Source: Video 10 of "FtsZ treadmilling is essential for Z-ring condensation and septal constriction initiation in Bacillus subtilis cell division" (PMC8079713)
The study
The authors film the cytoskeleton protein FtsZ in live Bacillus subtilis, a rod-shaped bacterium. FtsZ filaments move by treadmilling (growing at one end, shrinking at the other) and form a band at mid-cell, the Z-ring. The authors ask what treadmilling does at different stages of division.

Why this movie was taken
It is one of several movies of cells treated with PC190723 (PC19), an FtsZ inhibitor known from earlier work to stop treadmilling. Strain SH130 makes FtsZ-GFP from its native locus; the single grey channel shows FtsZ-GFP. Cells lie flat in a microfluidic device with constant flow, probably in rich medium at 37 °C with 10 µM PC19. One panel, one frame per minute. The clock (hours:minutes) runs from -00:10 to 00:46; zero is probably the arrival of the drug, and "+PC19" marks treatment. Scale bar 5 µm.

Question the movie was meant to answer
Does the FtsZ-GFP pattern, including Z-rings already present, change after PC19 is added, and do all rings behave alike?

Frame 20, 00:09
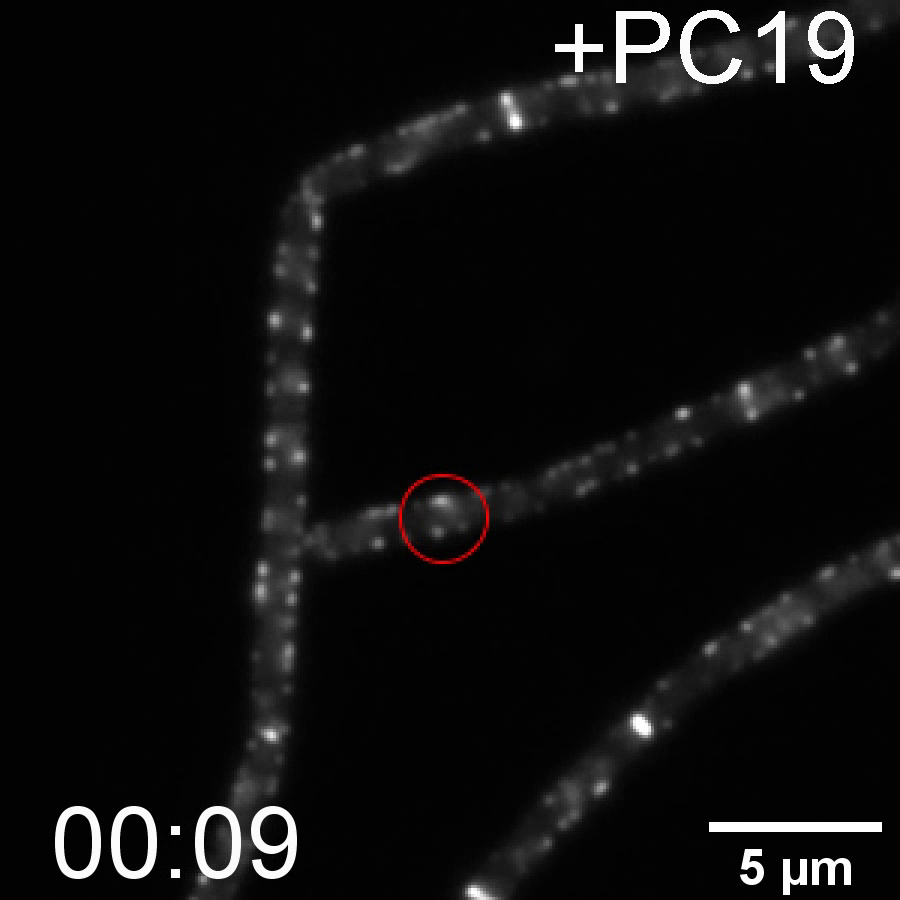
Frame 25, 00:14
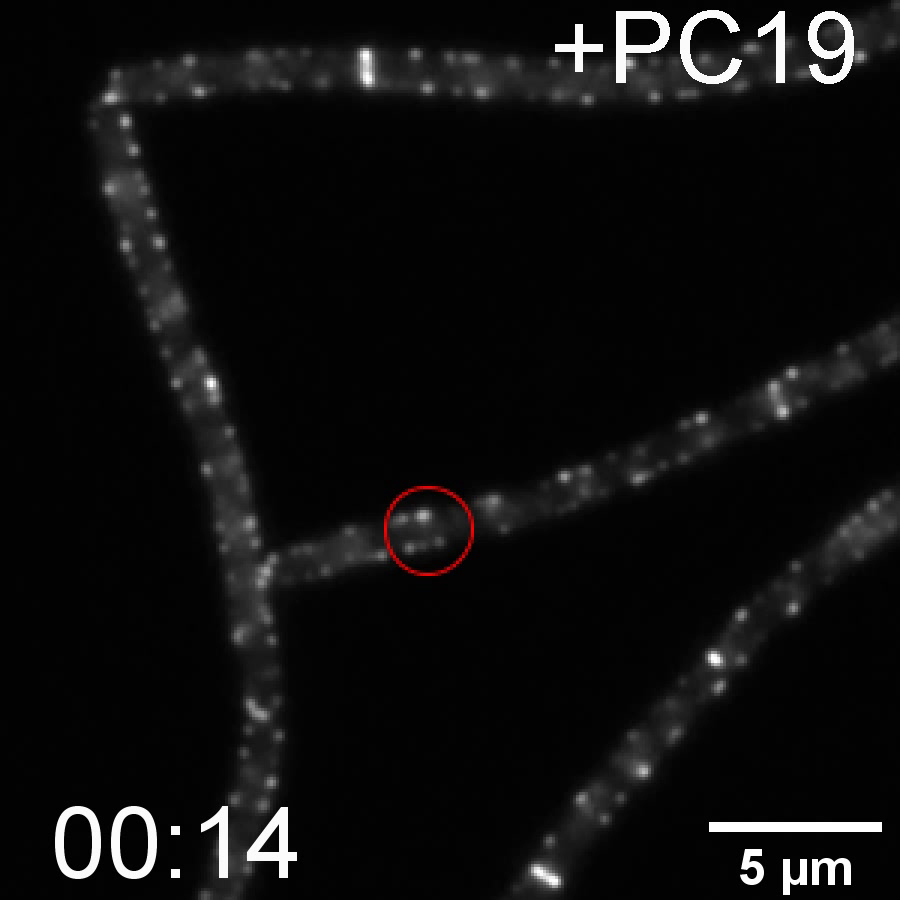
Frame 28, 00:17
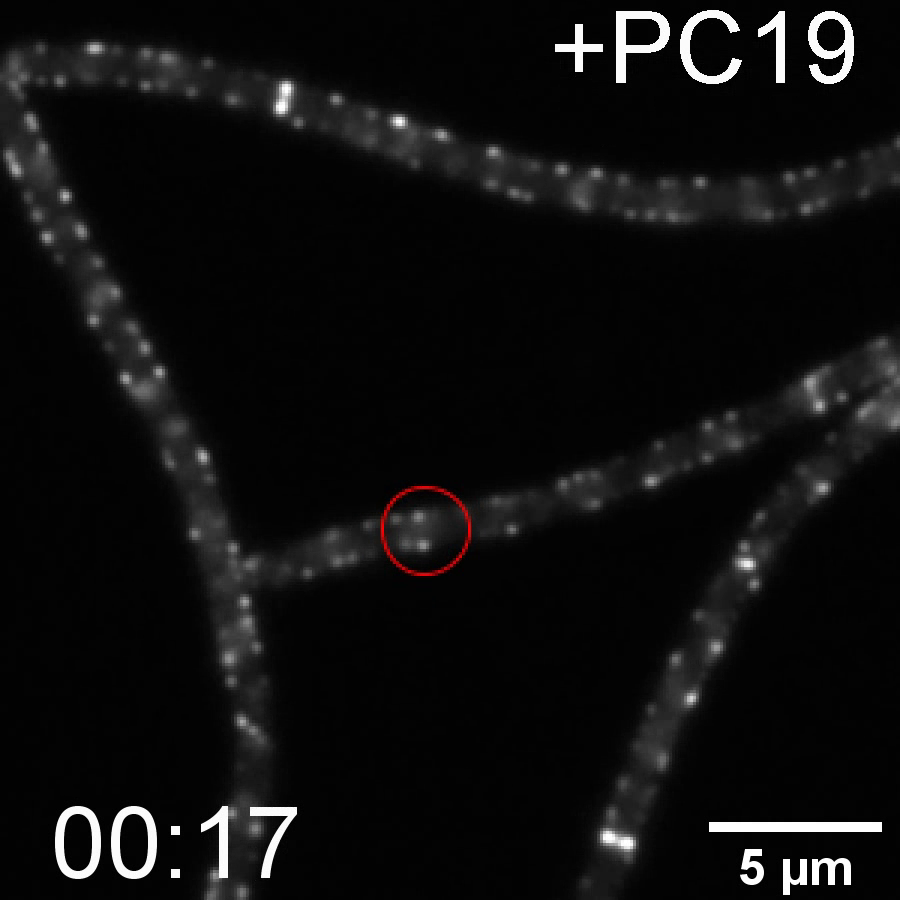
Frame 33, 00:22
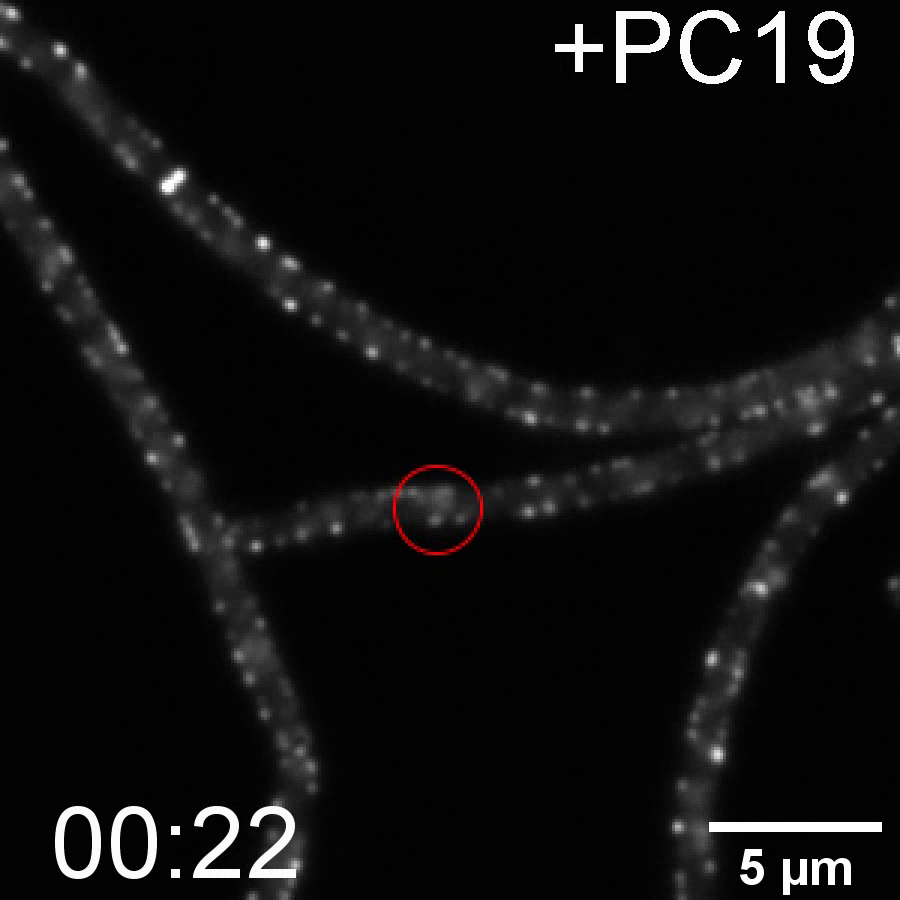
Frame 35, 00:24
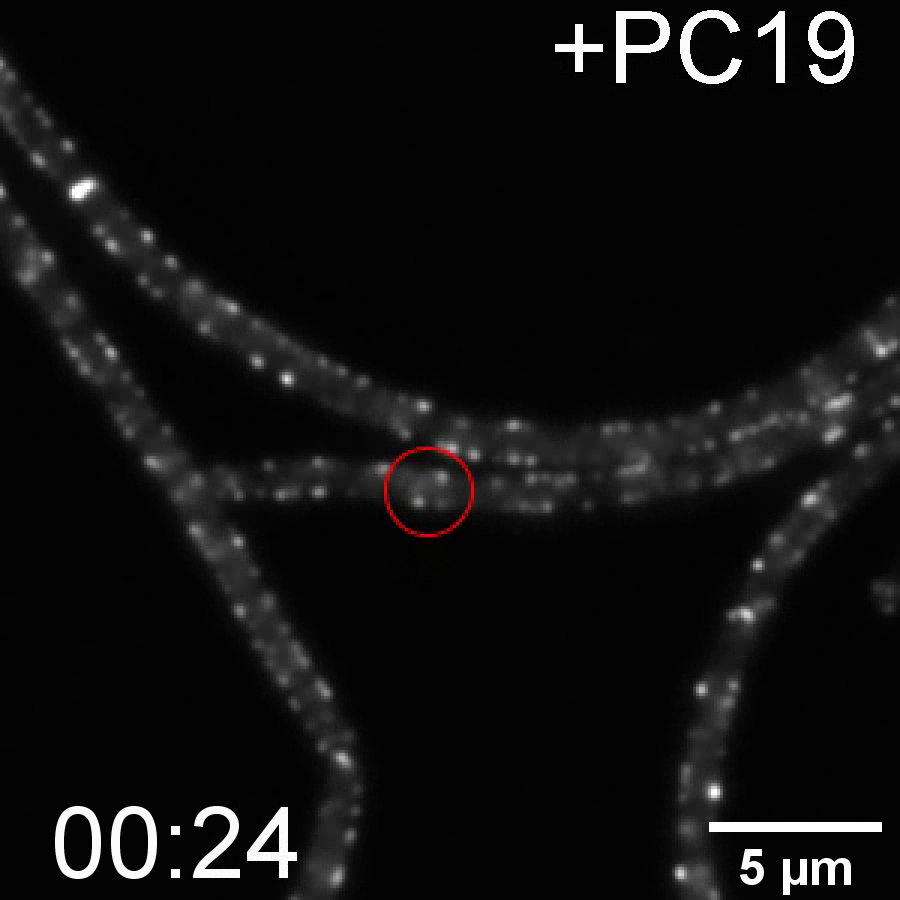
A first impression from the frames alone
A full-width ring begins measurable narrowing only about 14-17 minutes after PC19. Seen: this ring is full width before the drug and still about 1.1 µm at 00:14, then shortens to about 0.87 µm at 00:22 and 0.8 µm at 00:24, while the cell beside it keeps its width. Known from other work: PC19 arrests treadmilling within seconds. Inference: either constriction was irreversibly licensed but invisible when the drug arrived, or constriction can start without normal treadmilling in a sufficiently mature ring. The long lag makes this an informative borderline case for where the commitment point lies.

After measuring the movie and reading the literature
Ring narrows earlier than it looks
A bacterial division ring that seemed unchanged for about 15 minutes after a drug known to freeze its filaments was already measurably narrower by about 10 minutes, a kind of ring the source paper already reports.

What cannot be tested comes first. This movie has no synthase or membrane channel and one frame per minute, so whether this ring held PBP2B, had a shallow septum, or truly stopped treadmilling at time zero is inference from the paper's other experiments.

The ring itself is real: condensed and full width before PC19, it brightens and ends as a short bar at 00:25. The reader's dated onset is not supported. Fitted diameter averages 1109 nm before drug, 981 nm at 6-10 min, 860 nm at 11-14 min and 627 nm at 21-25 min. Five measurement series, each with two models, place the start between -8 and +5 min, and all ten 95% intervals exclude 14 min. The reader's 1.1 um at 00:14 is a blurred width that was about 1.25 um before drug.

Some results cut against a neat start at drug arrival. The 2D fit of a check drops at 1 min, stays at 926-983 nm to 10 min, and then falls again. The diameter drifts down before drug. Foci beside the ring disturb the 1-5 min frames. So the onset is known only to about -8 to +9 min, and a start a few minutes after arrest stays open (about 40%).

In other movies, 2 of 2 further mature rings that narrowed did so early: Video 12 at -3 to 0 min and an untracked ring in Video 13, from the same field, at +4 (-5 to 6). None of the 3 rings shows a 14-17 min lag. The second mature ring in the main movie has no significant slope (-3.3 +/- 4.4 nm/min against -18.4 +/- 2.9). Video 11's ring stays wide in readable frames, but its fits often fail, so it is weak support.

The paper reports this class: 29% of 56 mature rings went on to constrict, and Fig. 3a row 3 shows one that stays wide to 10 min, then shortens. Supplementary Fig. 13 covers nascent rings only. Supplementary Figs 14, 19 and 20 were not viewed as images. The authors scored FtsZ rings by eye after PC19 because foci spoil diameters, which also limits my fits. The nearest other paper finds 29% of intermediate rings finishing after FtsZ depletion, with PBP2b arrival as the marker.

What is left as new is one rough onset time for one ring. The long lag is a reading effect, and the narrowing is ordinary for this assay.

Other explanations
1. Start at 14-17 min after arrest: excluded by all ten onset intervals for this ring. About 2%.
2. Start a few minutes after arrest (+2 to +9 min): allowed by the line models, by the a check plateau and by Video 13's ring (+4, -5 to 6), whose residuals hardly separate onset 0 from 6 (47 vs 46). About 40%; not excluded.
3. Tilt or rotation: the long axis of a projected circle keeps its length (geometry); flanking FWHM shows no matching fall at 6-20 min. Under 2%.
4. Clipping, brightening or uneven brightness mimicking narrowing: clipped pixels masked, synthetic bias at most +22 nm, but neighbouring foci were not simulated and could explain the 1-5 min step. Under 5% for the whole decline.
5. FtsZ leaving the edge without septal ingrowth: no membrane channel, untested. About 5%.

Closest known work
PMC8079713 (source; opened): same assay and same outcome class, with PBP2B as the commitment marker. Left as new: only an onset estimate (-8 to +9 min) for one uncircled ring.
PMC7921118 (opened, passages): nearest other paper. ADEP depletion of FtsZ in B. subtilis; intermediate rings 71% abort, 29% finish (N=178), PBP2b arrival marks commitment. Differs in drug; no PC19 timing.
PMC10994842 (opened, passages): under PC190723 PBP2B still moves (8.1 vs 13.4 nm/s) and septal synthesis continues; no ring onset.
PMC10994846 (abstract only): S. aureus, constriction by synthase movement independent of treadmilling.

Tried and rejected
Automatic bright-spot tracking jumped between foci. The 2D fit of a check gave unstable cell widths (892-1599 nm) and a plateau at 1-10 min; it agrees that 14 min is too late but not on a steady early fall, contrary to what I first wrote. Edge width is less precise (rms 74 nm, dominated by the bad t=2 frame). Video 11 onset fits are useless (rms above 240 nm; failed frames). Two-parameter models do not fix onset better than about +/-8 min. Tests not possible here: PBP2B, membrane stain or fast imaging of this ring.

